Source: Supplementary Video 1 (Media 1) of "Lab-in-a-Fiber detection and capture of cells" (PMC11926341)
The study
The authors build a probe from two side-by-side fibers in a housing capillary: a multimode optical fiber that carries 488 nm light out and green fluorescence back to a detector, and a hollow capillary (inner diameter 90 µm) connected to a vacuum pump. They test it on cultured MCF-7 human breast cancer cells.

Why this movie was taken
It tests the probe in a suspension of unlabeled cells spiked with Calcein-AM labeled (green fluorescent) cells, about 20 unlabeled to 1 labeled. The probe is moved by a joystick-controlled stage and viewed from above with a microscope camera. The inset plots the light signal returned through the fiber (V, blue) against time (ms); the red dashed line is the threshold set to switch on the pump. Nothing in the frames labels which fiber is which. No scale bar is shown, but each fiber is 125 µm wide outside. Frame interval and playback speed are not stated.

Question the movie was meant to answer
How do the signal and the cells near the probe tip behave as the probe is scanned through the mixed suspension?

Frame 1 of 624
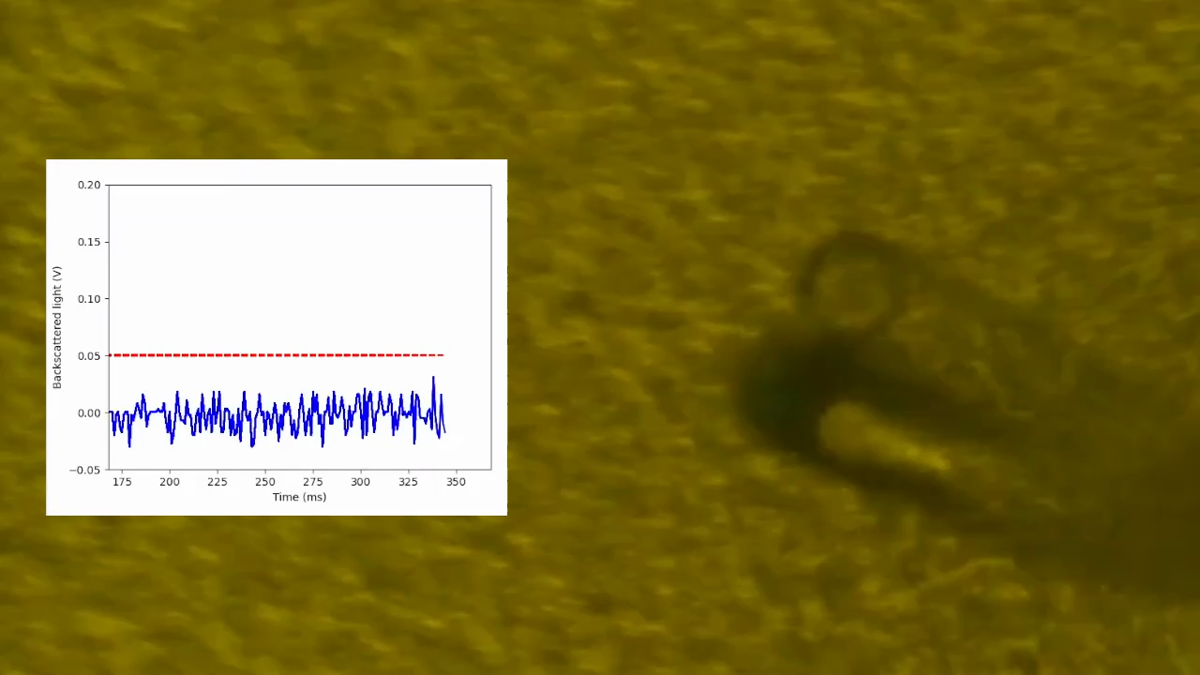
The system is a dense suspension of MCF-7 breast cancer cells, epithelial cells detached from their substrate, in which about one in twenty carries calcein. Calcein-AM enters cells as an uncharged, nonfluorescent ester. Esterases in living cells cleave it to charged, fluorescent calcein, which an intact membrane retains, so the label marks esterase-active, membrane-intact cells. Here it reports which cells were pre-stained, since unlabeled neighbours may be equally alive and should return only weak autofluorescence under 488 nm light. A labeled cell passing close to the optical fiber should therefore raise the returned signal, and crossing 0.05 V should start suction through the capillary. MCF-7 cells are typically 15–20 µm across, so the 90 µm bore could admit several at once. The experiment tests whether the signal picks out the rare labeled cells, and whether suction takes their neighbours too.

At present the probe seems to be sampling only unlabeled cells or medium: the trace fluctuates around zero, peaking near 0.03 V, with no sustained rise. The pump is presumably off, and cells crowd the field right up to the two fiber ends, with no cleared zone. Individual cells are poorly resolved, so labeled ones cannot be identified by eye, and one frame cannot reveal flow.

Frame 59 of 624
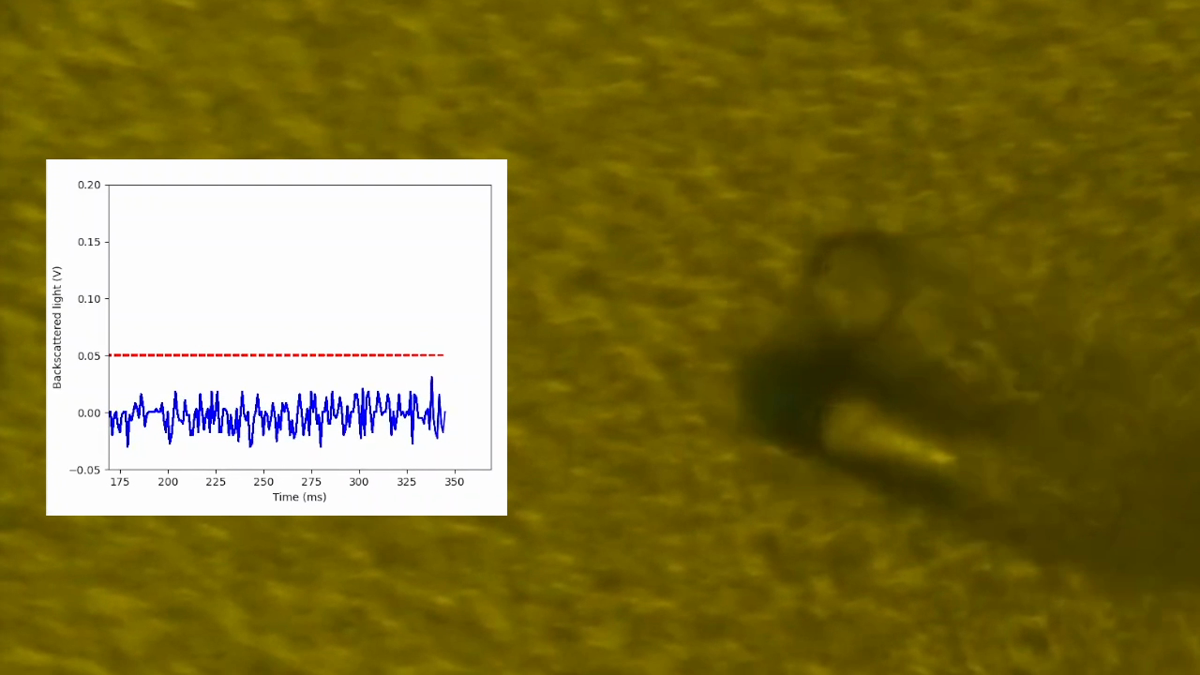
The cells stay essentially passive, with no sign that suction has started, but by the end the probe is being scanned past them. Until about frame 55 they keep their arrangement around the tip. Then the whole field slides as one block, by roughly 20 µm (about one MCF-7 cell diameter) relative to the fibers in four frames. Cells near the tip and far from it shift by the same amount, which is what stage motion gives; suction would draw cells near one mouth fastest. The cells travel from the lower fiber's side toward the upper fiber's, so the lower fiber leads the scan. No clearing opens.

A faint, wavering glow at the end of the lower fiber is probably 488 nm light leaving it and scattering, which would make this the optical fiber and the ring-shaped end above it the capillary. Weak fluorescence could contribute, but the glow comes and goes without a matching rise in signal, so it does not identify a calcein-loaded cell.

The signal stays below threshold, but its trace advances by only about 1 ms on its own axis, so it hardly samples this interval and cannot exclude labeled cells nearby.

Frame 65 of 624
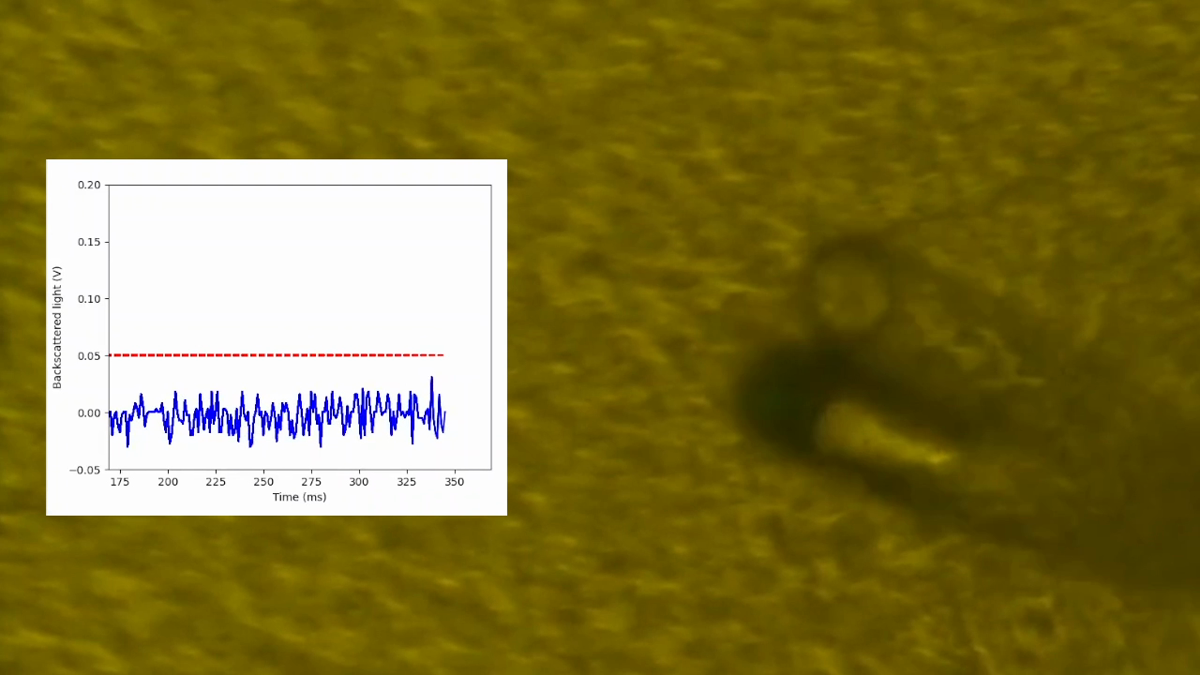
The cells continue to slide past the probe as a block, so the tip is still being scanned into new suspension. Relative to the fiber ends, the field moves by roughly 20 µm, another MCF-7 cell diameter, in two quick steps and in the same direction as before, from the optical fiber's side toward the capillary's. Cells close to the tip keep their places relative to distant ones, so the probe does not visibly drag them along, probably because many have settled or lie out of the tip's plane. Each step therefore brings a slightly different group of cells within reach of the optical fiber.

No cells converge on either fiber and no clearing opens, so there is still no sign of suction. The faint glow at the lower fiber stays weak without any cell-sized spot arriving or leaving. The trace does not advance, so it cannot show whether these steps brought a calcein-loaded cell into the light.

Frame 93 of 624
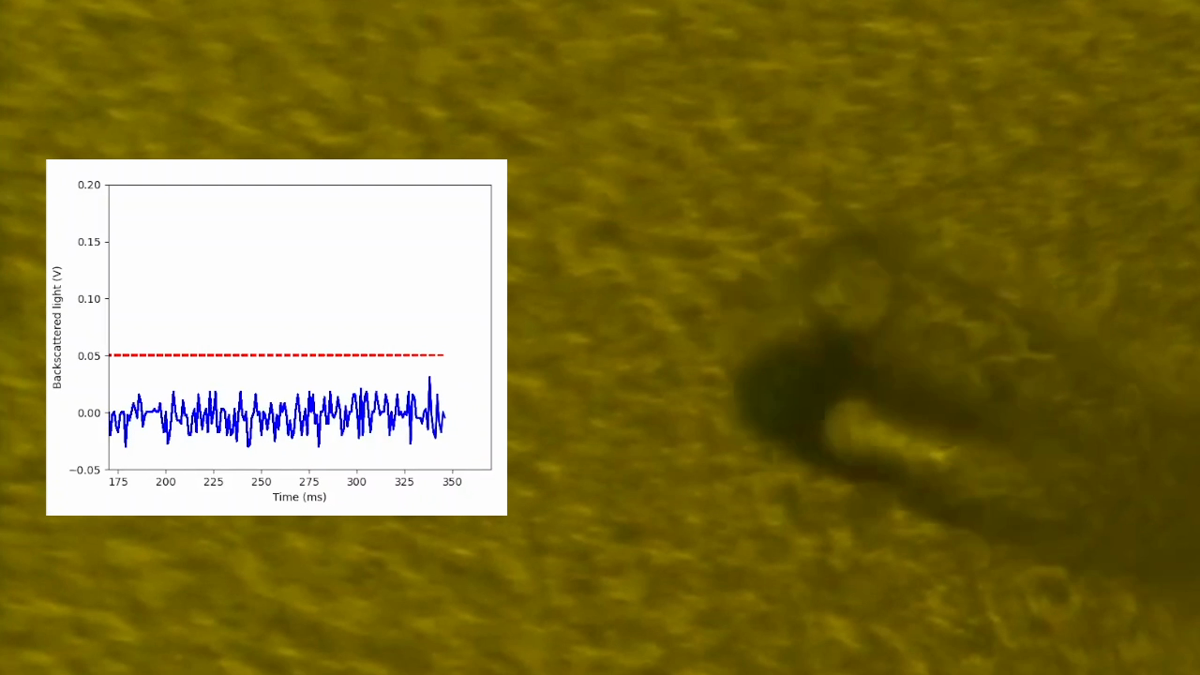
The cells are carried past the probe again, after a pause of about 20 frames in which they barely shift relative to it. Near the end the whole field slides in two steps of roughly 10 µm each, for a total of about 25–30 µm over the interval, again from the optical fiber's side toward the capillary's. Cells beside the fibers and cells far ahead move together, as expected when the stage moves the probe relative to settled cells. Suction should instead pull cells toward the capillary mouth and leave a gap, and neither appears.

The faint glow at the lower fiber wavers weakly even during the pause, while the cells next to it stay put. That makes a passing calcein-loaded cell an unlikely cause and favours fluctuating excitation light, or a mismatch between its modulation and the camera's timing.

The returned signal remains below threshold, but its trace gains only about 1 ms, so labeled cells could still lie nearby, outside the fiber's small detection zone.

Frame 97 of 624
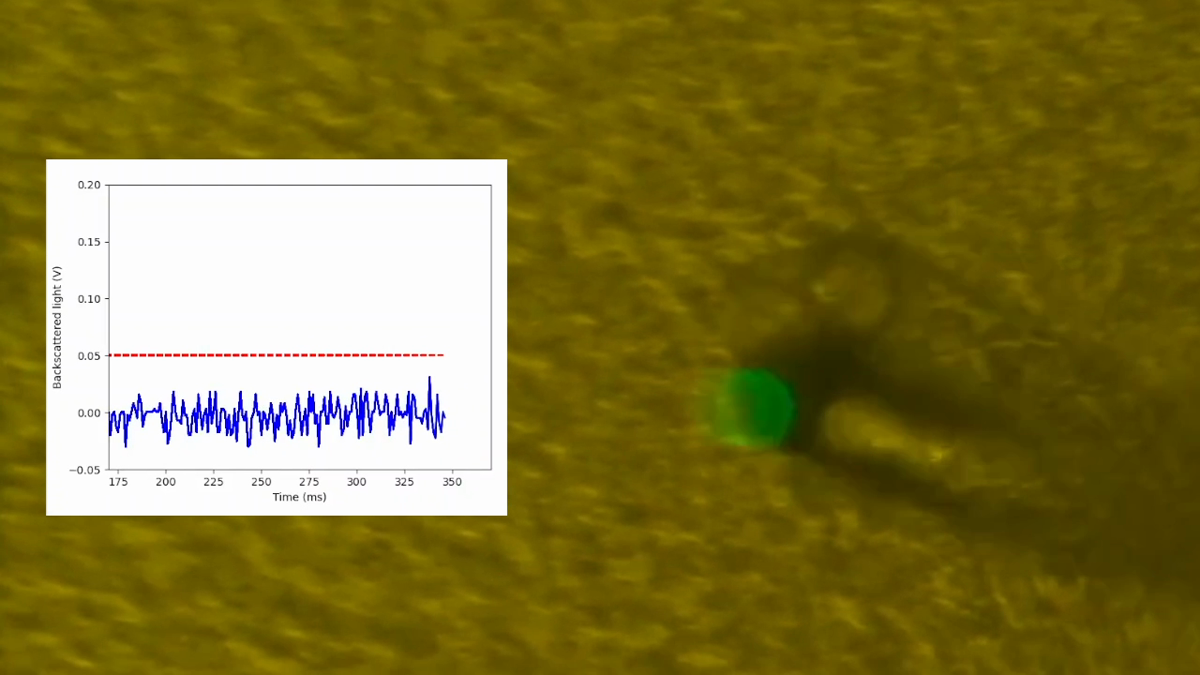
The cells beside the optical fiber are probably now being strongly illuminated, just as the probe steps on to new ones. A bright glow appears at the lower fiber's end between frames 95 and 97, in the same step in which the whole cell field slides by about 20 µm, one MCF-7 cell diameter, relative to the tip. The coincidence means that arrival of a calcein-loaded cell has to be considered. However, the glow is as broad as several MCF-7 cells, too large to be one labeled cell, and it spreads forward from the tip, which fits 488 nm light being switched on or sharply raised, with cells and medium scattering it. Calcein fluorescence may contribute, but no individual bright cell stands out. The strong glow supports the lower fiber as the optical one.

The trace does not advance, so it cannot yet say whether a labeled cell lies in the beam. Correcting my earlier reading, the low signal so far may not reflect cells sampled under full excitation. Cells near and far move together rather than toward the capillary, and no clearing opens, so suction is still not evident.

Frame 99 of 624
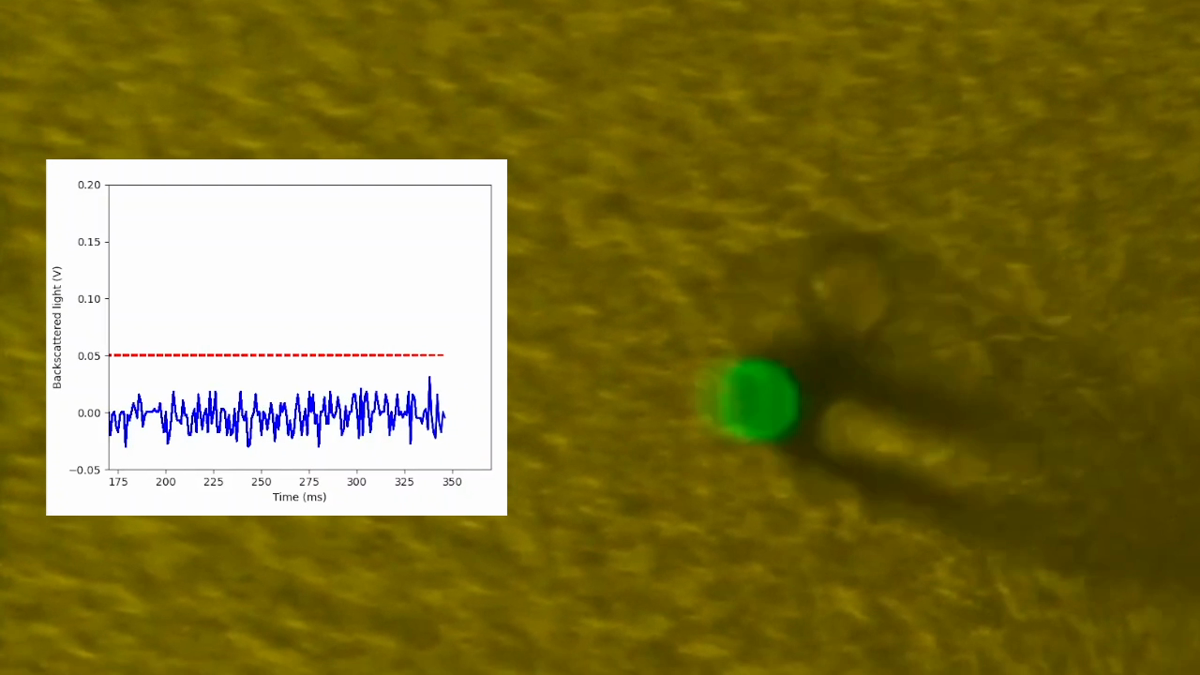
The cells slide on past the optical fiber, by a further 10 µm or so, while the light at its end strengthens. The glow brightens, mainly on the side nearest the fiber, and becomes a more complete, sharply bounded disc roughly three quarters as wide as the fiber. It keeps to the fiber's end although the cell field shifts underneath. An MCF-7 cell would be several times narrower, and a scattering cell cluster should travel with the field and would probably have an uneven edge. Correcting my earlier emphasis on scattering by cells and medium, much of this light may come from the illuminated fiber face, with only the fainter fringe ahead reaching the cells. Calcein fluorescence could still contribute, but no separate labeled cell is visible.

The trace does not advance, so it gives no reading for this interval. The cells move as one block with no clearing, so there is still no evidence of suction.

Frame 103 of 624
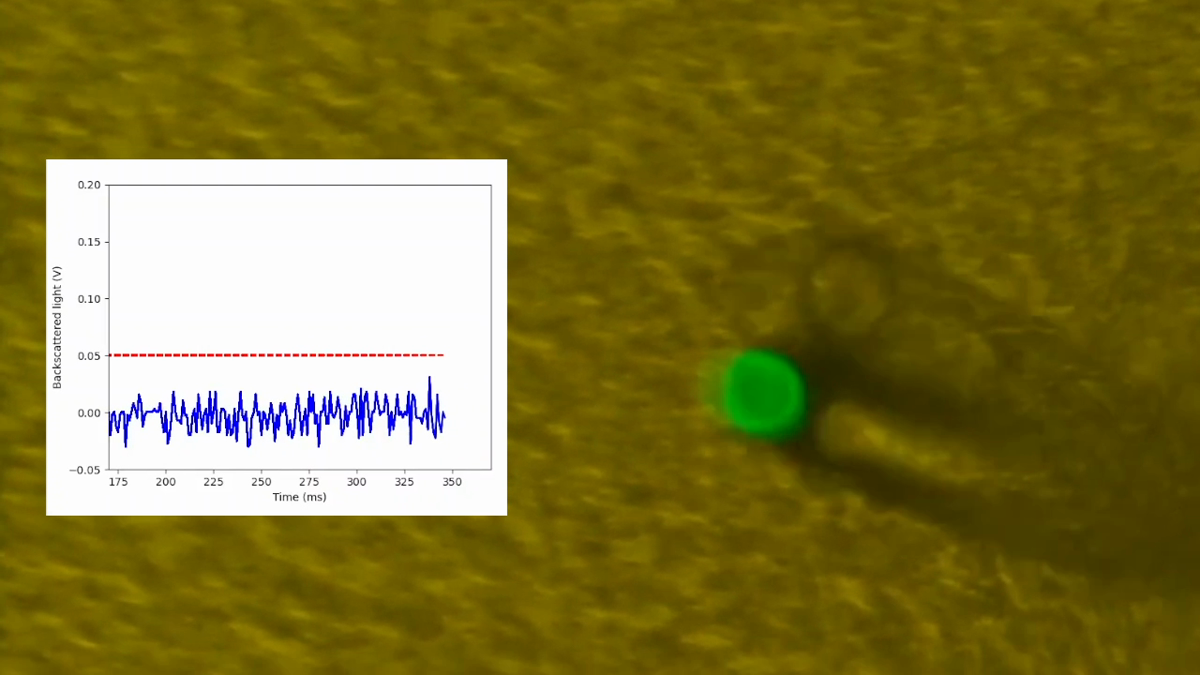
The cells are carried another 10 µm or so past the tip, less than one MCF-7 cell diameter, and none of them visibly responds to the light. Again the whole field shifts as a block from the optical fiber's side toward the capillary's, so the scan continues in the same direction. The glow shifts slightly, by about 7 µm, and fills out into a rounder disc with a brighter rim. It stays attached to the optical fiber, which supports a lit end face over a free calcein-loaded cell. The change in shape may come from a slight tilt or height change of the tip, or from the different cells now lying in the beam.

The texture beside the capillary changes because new cells have moved there. No cells stream toward its mouth faster than the rest and no clearing opens, so scanning is likelier than suction. The trace does not advance, so whether a labeled cell lies in the beam remains unknown.

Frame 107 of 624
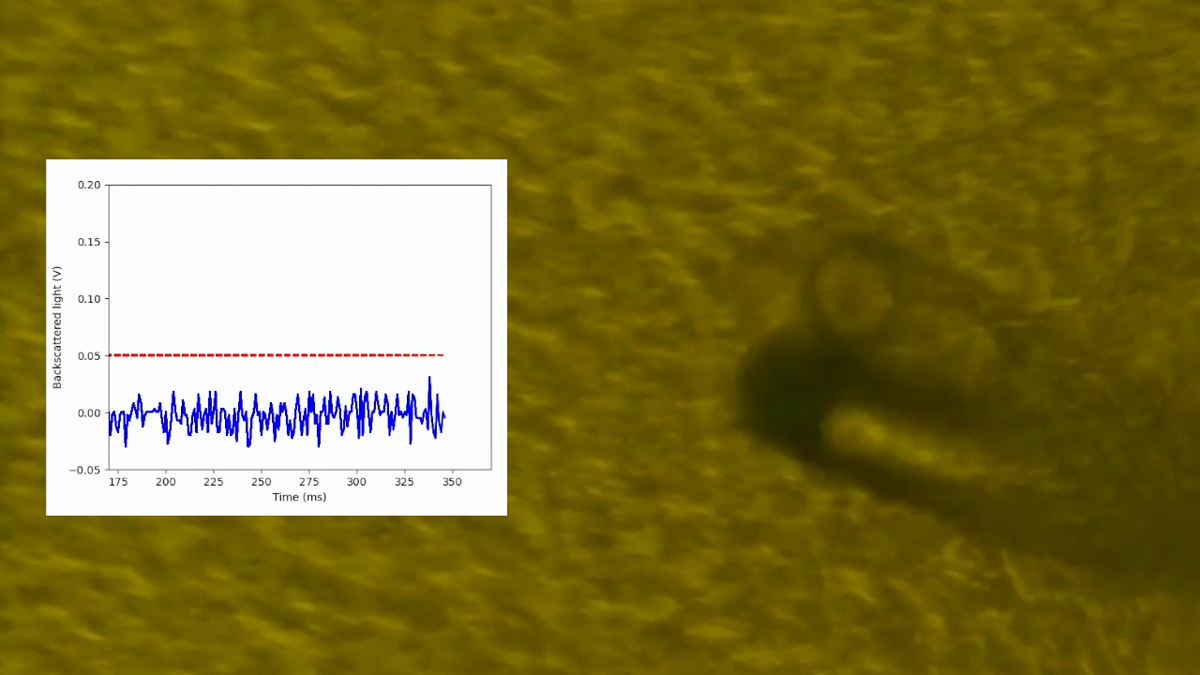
The cells near the optical fiber have lost most or all of their excitation light, and they show no response to losing it. The glow holds steady at first, then disappears between two neighbouring views, leaving a dark fiber end. A calcein-loaded cell drifting away should appear as a small spot leaving the tip, and bleaching or dye leakage would normally fade more gradually. The light was therefore probably switched off or blocked, or is pulsed and the camera is catching its off phase. This strengthens the view that the disc was mainly the lit fiber face. No labeled cell glows in its place, but without excitation a calcein-loaded cell would also be dark.

The cells shift by only about 5 µm relative to the tip, so the scan seems to be slowing. Since frame 55 they have moved past it by about 120 µm, roughly one fiber width or six to eight cell diameters, with no stream or clearing to suggest suction. The trace does not advance here and gained a single point during that whole sweep, so it cannot show what the passing cells returned.

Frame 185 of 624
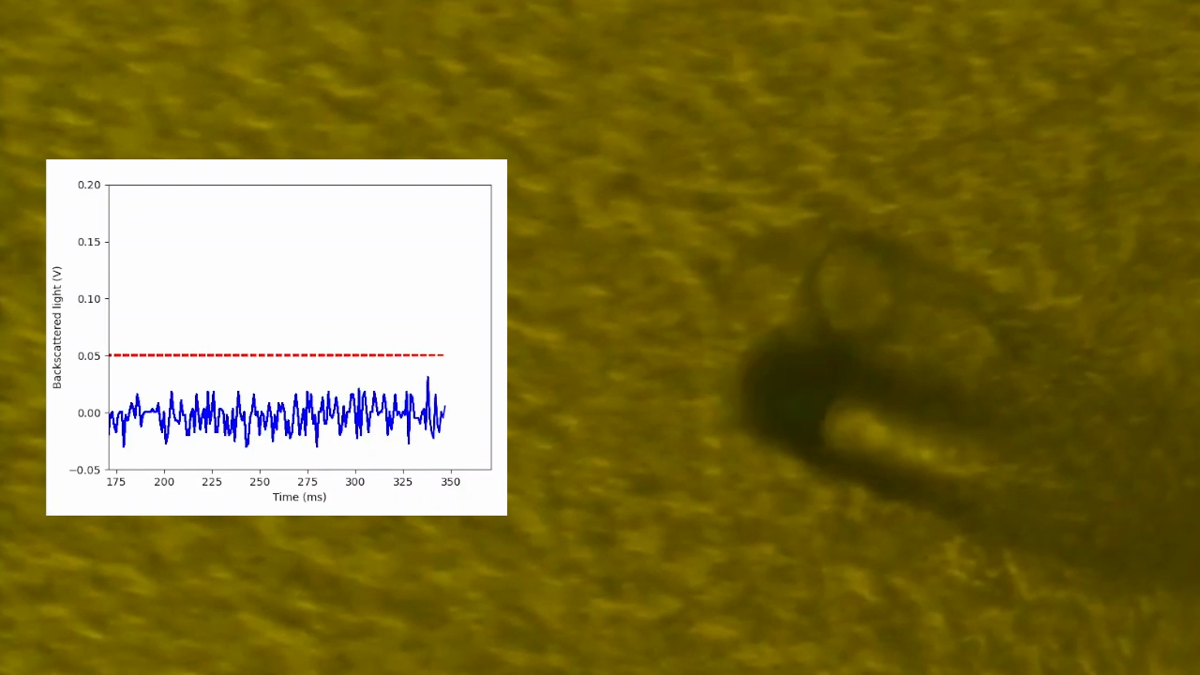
The cells stay in place relative to the probe, so the scan has stopped and the optical fiber faces one patch of suspension while its light goes on and off repeatedly. The disc reappears and vanishes about half a dozen times, always at the same fiber end and with the same faint forward fringe, while the cells around it do not move. A calcein-loaded cell would be unlikely to come and go so abruptly and look identical each time, so the light is probably being gated, or pulsed and beating against the camera's exposure. This corrects my earlier picture of a single switch-on at frame 97: the visible glow is not a reliable guide to when cells are excited.

The returned signal gains only about 1 ms and ends near zero, giving no evidence of a labeled cell within the detection zone. Such slow plotting suggests its axis does not match the movie's pace, so signal and glow cannot be aligned closely. No cells converge on the capillary and no clearing opens, as expected if the pump remains off below threshold.

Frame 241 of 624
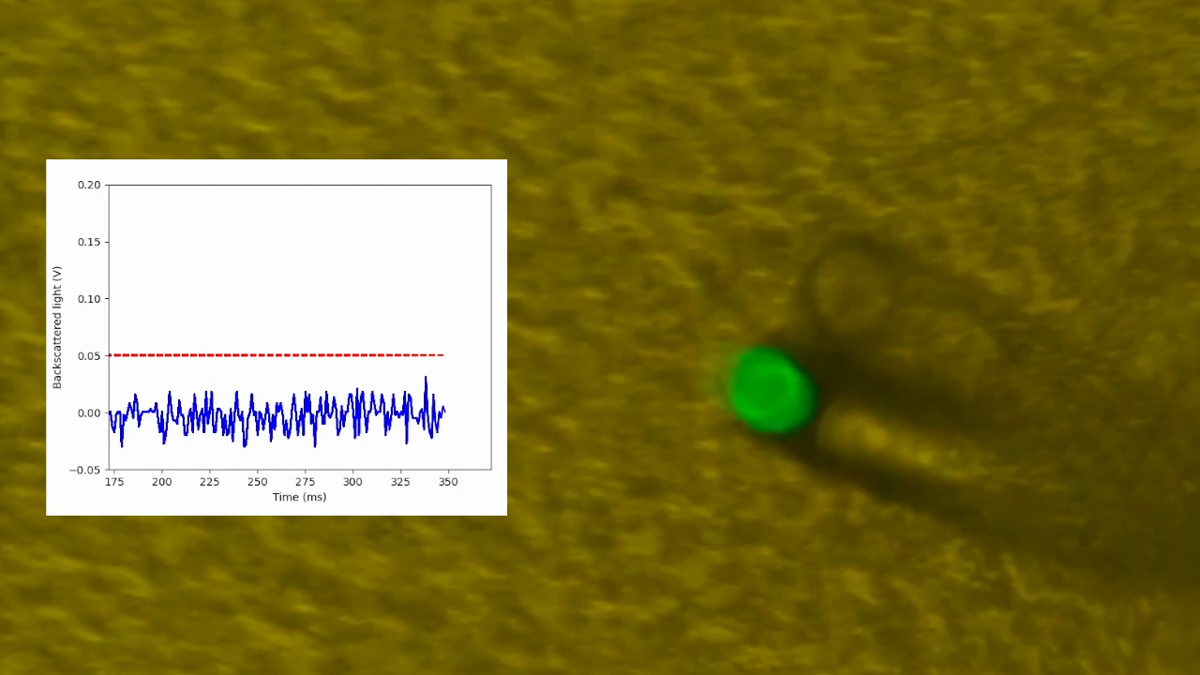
The cells show no response, and they keep their places relative to the probe to within about 1 µm, so the optical fiber still faces the same patch of suspension. From about frame 225 the cells and the fiber ends both look somewhat sharper, which changes the fine texture beside the tip. Because cells and probe sharpen together without sliding past each other, refocusing of the camera is the simplest cause, although a small change in probe height cannot be excluded. No cells converge on the capillary and no clearing opens, so there is no sign of suction.

The optical fiber's glow goes on and off several times and reappears at differing strengths, always at the same place on the fiber end. Intermediate levels fit pulsed excitation caught for varying fractions of the camera exposure better than the simple on-off gating I considered earlier. Calcein inside a retained cell would not fill and empty this way, so brightness here does not measure labeled cells.

The returned signal adds only a millisecond or so and stays near zero, giving no evidence of a labeled cell in the detection zone.

